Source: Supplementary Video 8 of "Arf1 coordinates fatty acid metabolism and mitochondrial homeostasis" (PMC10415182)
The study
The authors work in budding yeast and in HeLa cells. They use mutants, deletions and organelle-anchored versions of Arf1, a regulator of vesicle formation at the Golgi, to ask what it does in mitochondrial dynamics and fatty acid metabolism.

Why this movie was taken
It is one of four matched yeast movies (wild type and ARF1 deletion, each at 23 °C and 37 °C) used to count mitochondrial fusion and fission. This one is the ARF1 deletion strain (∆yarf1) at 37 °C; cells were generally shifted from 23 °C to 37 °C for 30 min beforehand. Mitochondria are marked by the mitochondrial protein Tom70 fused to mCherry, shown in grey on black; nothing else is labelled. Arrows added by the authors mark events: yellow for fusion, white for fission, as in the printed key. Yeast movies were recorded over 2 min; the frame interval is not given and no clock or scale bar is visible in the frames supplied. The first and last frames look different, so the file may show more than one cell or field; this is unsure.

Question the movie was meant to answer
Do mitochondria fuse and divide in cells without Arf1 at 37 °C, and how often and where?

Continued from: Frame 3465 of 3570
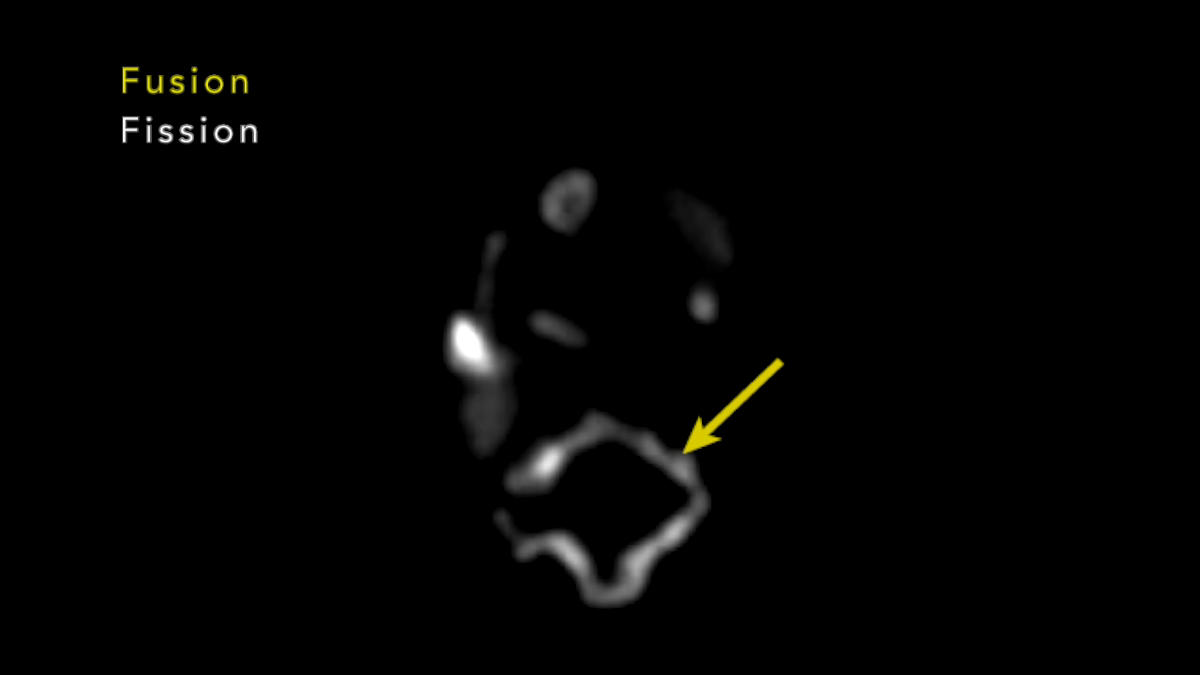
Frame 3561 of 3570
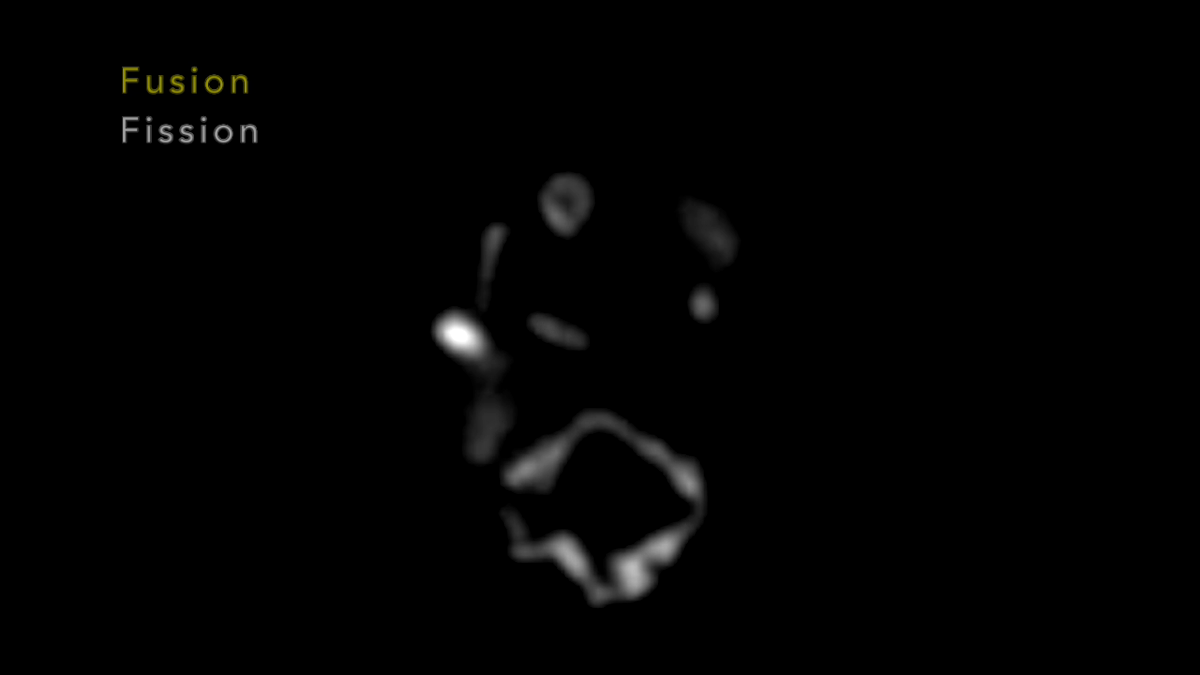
The new join holds to the end of this replay: Tom70 stays continuous through the former gap after the fusion mark goes, favouring lasting outer-membrane fusion without Arf1. Membrane keeps shifting along the joined tubule, gathering as a swelling near the join and a thicker fold by the deep bend, while the stretches between thin without breaking.

At the opposite gap, the swelling's end and the long tubule's tip meet midway for about one recorded image, with faint Tom70 between them, then draw apart. Contact alone therefore need not end in lasting fusion; perhaps Fzo1 did not dock them, or they lay at different depths. The tip afterwards dims to a thin hook that still seems faintly attached, so the sliver noted earlier was more likely this tip with its neck near detection than a piece cut off by Dnm1.

Counting replays once, the marked tally is three fusions and two fissions across three recordings. Both processes evidently persist without Arf1 at 37 °C, but yeast also has Arf2, and cells tolerate losing either gene but not both (PMC8619211), so this does not show that they need no Arf at all. Whether their rates are normal needs the matched wild-type counts.

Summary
Yeast mitochondria form a network whose connectedness depends on the balance between fusion (Fzo1, Ugo1, Mgm1) and Dnm1-driven fission. Tom70 shows outer-membrane continuity only. Each of the three recordings is shown twice, about 58 recorded images per pass; if a pass covers the stated 2 min, that is roughly 2 s per image. I cite file frames.

In the first (to about frame 1300), a tubule's side branch and a drawn-out rounded mitochondrion form a continuous bridge (fusion mark; frames 409–451). It breaks, returns faintly for one image (about 481) and is lost (fission mark on the replay; lost by 1015).

In the second (1393–2433), an arched tubule's far arm joins a two-lobed neighbour (by 1603; fusion mark on the replay, joined by 2125). Its crest then thins and parts (fission mark; cut by 1627). Both changes last to the end of the clip.

In the third (2525–3565), two facing tubules touch briefly (about 2635–2641), separate, and later join end to end (fusion mark; from 2857). The join lasts, and membrane gathers into swellings beside it while neighbouring stretches thin.

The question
The movie answers partly. Mitochondria lacking Arf1 do fuse and divide at 37 °C: the authors mark three fusions and two fissions, counting replays once. Two fusions are end to end (1603, 2857) and convincing because continuity persists. The third joins a branch tip to a small mitochondrion and lasts about six images. One fission cuts a tubule at its crest (1627). The other breaks a very thin thread, and its exact moment is uncertain because the thread returned once. Fusion therefore occurs at tips, and fission along thin stretches. Arf2 is still present in this strain; yeast tolerates losing either gene but not both (PMC8619211), so a need for Arf activity in general is not tested.

How often is not answered. The matched wild-type film at 37 °C also marks both processes (five fissions and at least four fusions in three recordings), but clips probably chosen for their events cannot give rates, and unmarked losses of continuity may be focus drift. Normal, raised or lowered rates all remain possible.

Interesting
First, in the second recording the far arm fuses while the crest is intact; the crest thins in the next image and is gone two images later (1603–1627). Tension from the new join could break it, or it could be coincidence. One shared ER contact holding both machineries, as in mammalian cells (PMC9725753), explains two separate sites less well. It is one pair. Fast volumetric imaging with Dnm1, Fzo1 and ER markers, in many cells and in *dnm1* mutants, would test it.

Second, the first cell's bridge (409–451) is brief. It resembles the "kiss and run" of mammalian mitochondria (PMC3359327), or it may be contact without full merger. The third cell's tips also touch and withdraw, unmarked, before their lasting join. Confidence in full fusion is low for both brief contacts. A photoactivated matrix protein would show whether contents mix, and an inner-membrane marker whether both membranes join.

Third, a rod with a tail bends round and becomes a ring with a dim centre (2743–2833). The gradual folding favours curling over simple swelling, though a tubule turning end-on is possible. In mammalian cells, uncoupled mitochondria also change from tubes to ring-like forms that are really indented spheroids (PMC5762872). Z-stacks with matrix and membrane-potential dyes would separate these; matched wild type and reduced illumination would test for effects of Arf1 loss, heat or light damage.

